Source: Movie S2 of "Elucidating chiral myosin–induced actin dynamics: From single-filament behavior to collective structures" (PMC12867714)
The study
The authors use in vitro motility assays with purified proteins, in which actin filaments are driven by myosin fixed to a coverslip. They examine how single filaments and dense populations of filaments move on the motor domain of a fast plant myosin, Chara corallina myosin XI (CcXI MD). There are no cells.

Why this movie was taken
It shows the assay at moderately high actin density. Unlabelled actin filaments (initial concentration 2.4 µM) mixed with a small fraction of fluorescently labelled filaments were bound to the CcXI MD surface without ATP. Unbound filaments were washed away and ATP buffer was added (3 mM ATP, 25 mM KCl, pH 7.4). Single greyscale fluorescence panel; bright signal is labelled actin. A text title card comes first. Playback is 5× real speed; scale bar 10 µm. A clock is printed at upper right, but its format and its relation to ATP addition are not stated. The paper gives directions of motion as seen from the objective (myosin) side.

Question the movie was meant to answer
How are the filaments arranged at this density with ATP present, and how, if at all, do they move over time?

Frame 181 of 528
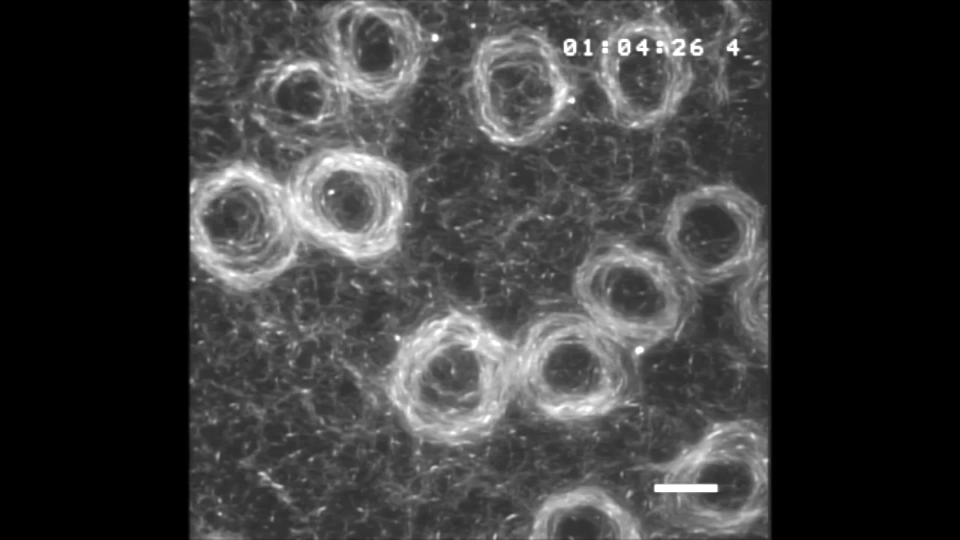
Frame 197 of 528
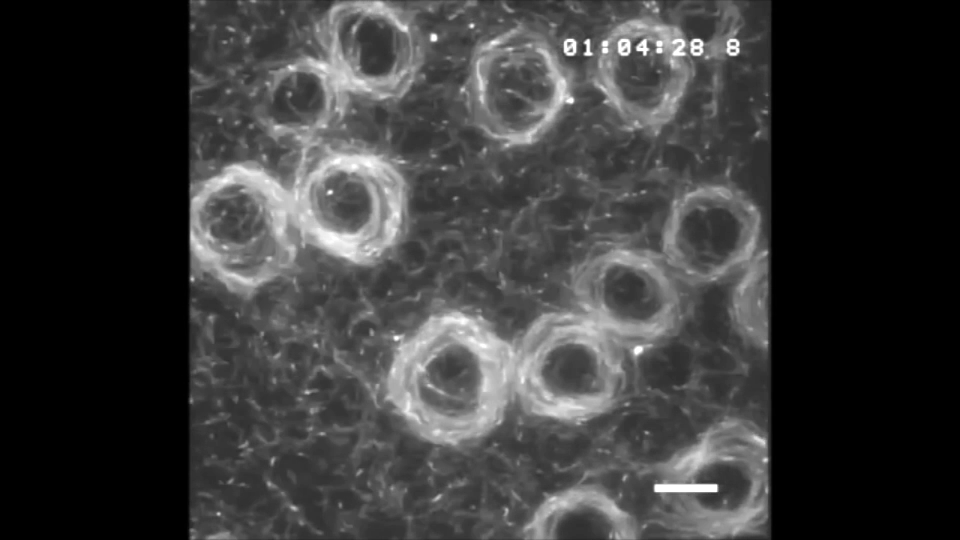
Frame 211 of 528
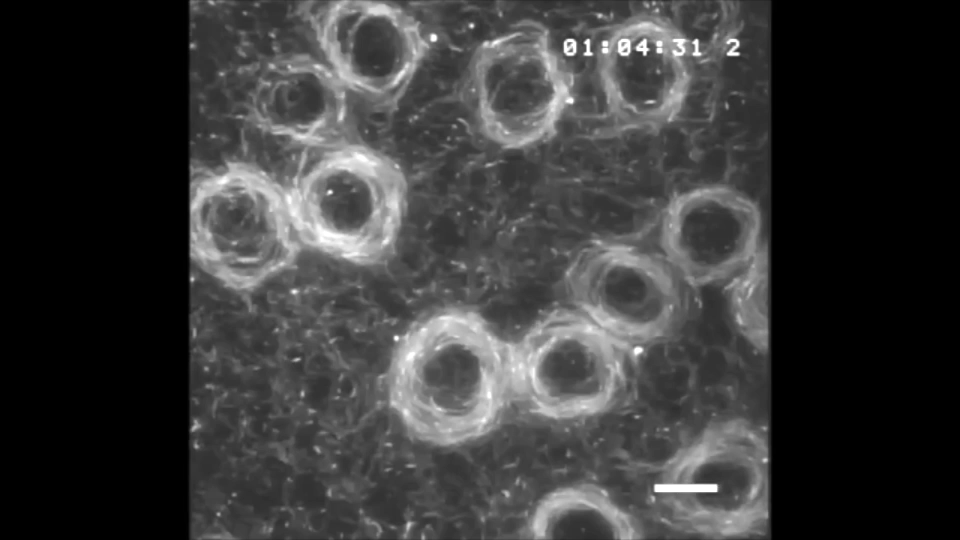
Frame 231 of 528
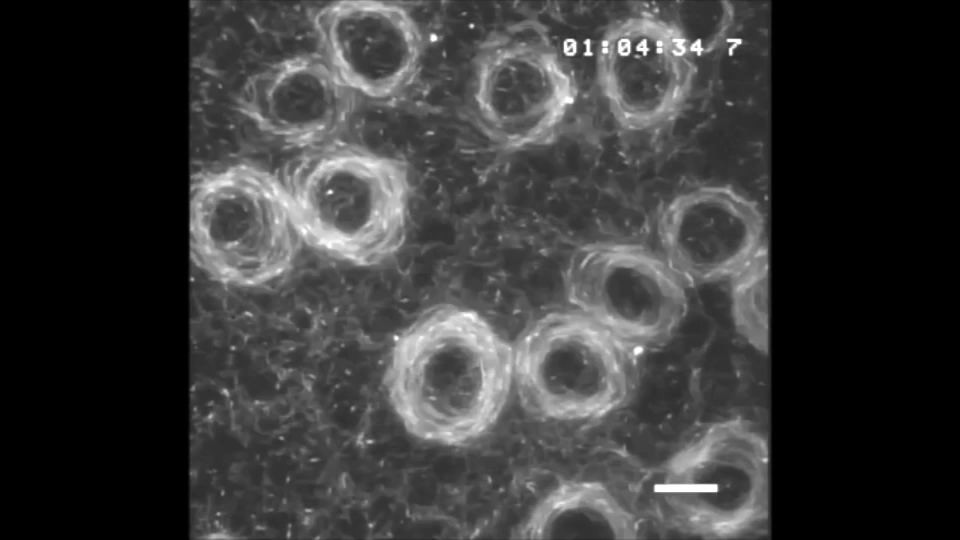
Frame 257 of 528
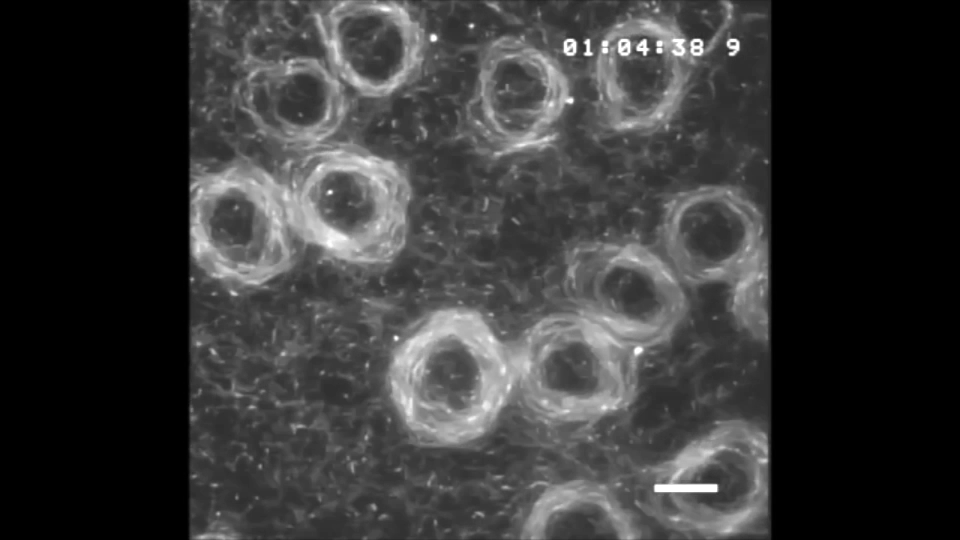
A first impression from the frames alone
Every ring circulates clockwise, with no counter-rotating partner. Seen: labelled filaments advance clockwise, as displayed, in all ten well-seen rings at about 3.4 µm/s for 57 s. This holds for touching rings, where opposite rotation would let the neighbouring lanes run parallel. Established: head-on alignment of stiff polar filaments alone has no handedness and should give both senses. Inference: a molecular chirality (filament helix or lateral component of the myosin stroke) is amplified into one sense for whole rings. The title card already claims the direction. The lack of any exception, despite unfavourable contacts, is the stronger point.

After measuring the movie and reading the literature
All actin rings turn the same way
All 12 actin rings measured in this movie, including rings pressed against each other, circulate clockwise at about 3.5 µm/s, which the paper itself reports and traces to a myosin that steers single filaments clockwise.

Actin filaments glide over a lawn of Chara myosin XI motor domains and, when moderately dense, gather into rings. The first reader said all ten well-seen rings turn clockwise at about 3.4 µm/s, even where two touch.

Two things the explanation needs could not be tested: rings on a motor without this chirality, and young rings, where the search for counter-rotating ones returned nothing.

The observation itself holds. After removing repeated frames, I followed the pattern around each ring by angular cross-correlation. All 12 of 12 rings, two of them cut by the frame edge, move clockwise as displayed at 3.2-3.6 µm/s. Displacement grows in proportion to lag, so this is not aliasing, and ring-free circles give no net rotation. At two contacts, filaments move down on one side and up on the other, clearly at one and more weakly at the second. Uniform chamber flow cannot do this.

In four other movies, 27 of 30 sampled ring positions turn clockwise. Two were undecidable. One, in methylcellulose, read counterclockwise; the circle seems to lie between rings, but I could not recheck it. At low density, 62 of 62 single filaments curve clockwise, at 19 degrees per µm and 3.5 µm/s.

The best explanation is that the motor deflects each filament's leading tip to one side, and alignment turns that bias into whole rings of one sense. The matching sense of filaments and rings is measured here. That the motor is the cause is inferred, mainly from the authors' near-straight paths on muscle myosin and their simulations.

None of this is new. The title card, legend, Abstract, Results and Fig. 2 state clockwise rotation, and Fig. 2B is a still of this movie. The Discussion already contrasts these rings with non-chiral systems that turn both ways. Fig. 3 adds a limit: about 11% of filaments inside rings run counterclockwise, so the single sense belongs to rings, not to every filament. My own correlation could not separate such a minority from filament periodicity.

The nearest other paper I opened shows bacterial FtsZ filaments with clockwise-biased paths forming one-handed rotating rings. What remains as new is a ring count and antiparallel motion at two contacts, and the second follows directly from all rings turning one way. I opened Figs 2 and 3 and parts of the supplement text, but not Figs 1 and 4 or the supplementary figures as images.

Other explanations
1. Filament helix alone sets the sense. Against: skeletal myosin II moves filaments almost straight. About 4%; a joint contribution of helix and motor is not excluded.
2. Chance symmetry breaking. 12 of 12 has p about 0.0005 two-sided if rings were independent, which is not shown; four other movies agree. About 1%.
3. Same-sense recruitment between neighbours. Against: same-sense neighbours make antiparallel contacts at both contacts measured. About 1%.
4. Chamber flow or drift. Against: motion closes round rings and reverses across contacts; control circles give about zero. Under 1%.
5. Aliasing or repeated frames. Against, in the main movie: displacement grows linearly over lags 3-5. Under 1%.
6. Image mirroring would reverse the label, not the uniformity. The paper states clockwise from the objective side; I cannot check the camera path. About 2%.

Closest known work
PMC12867714 (source paper, opened): same movie, same claim, same mechanism. Left over: a ring-by-ring count and contact shear at two contacts.
PMC10709145 (opened): FtsZ filaments with clockwise-biased curved paths form chiral rotating rings at intermediate density; same principle, but treadmilling on membranes, not motor-driven gliding.
PMC10374968 (not opened, abstract opening): Drosophila myosin 1D, unlike 1C, propels actin in leftward circles; single filaments, not rings.
PMC5979038 (not opened, abstract opening): FtsZ chiral vortices and rings on membranes.
PMC8872768 (not opened, abstract opening): Chara myosin XI velocities; no rings in the part seen.
The fascin/actin, dynein and kinesin ring papers are known to me only through the source paper's Discussion.

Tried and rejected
A first correlation keeping static structure was dominated by a zero-shift peak; it was replaced by a time-filtered, antisymmetric version. A grid search for counter-rotating young rings in S7 and for exceptions in S3 and S15 returned no output, so nascent rings are untested. One S15 circle at (175,280) read counterclockwise (-0.15 to -0.20). By eye it is not centred on a ring, and a gap between clockwise rings would read that way, but this was not verified and it stands as a possible exception. S3 position h and S7 ring e were undecidable. In S3, S11 and S13 the peak did not grow in proportion to lag, so those movies give sense only; speeds there, which look lower than in the main movie, were not used.

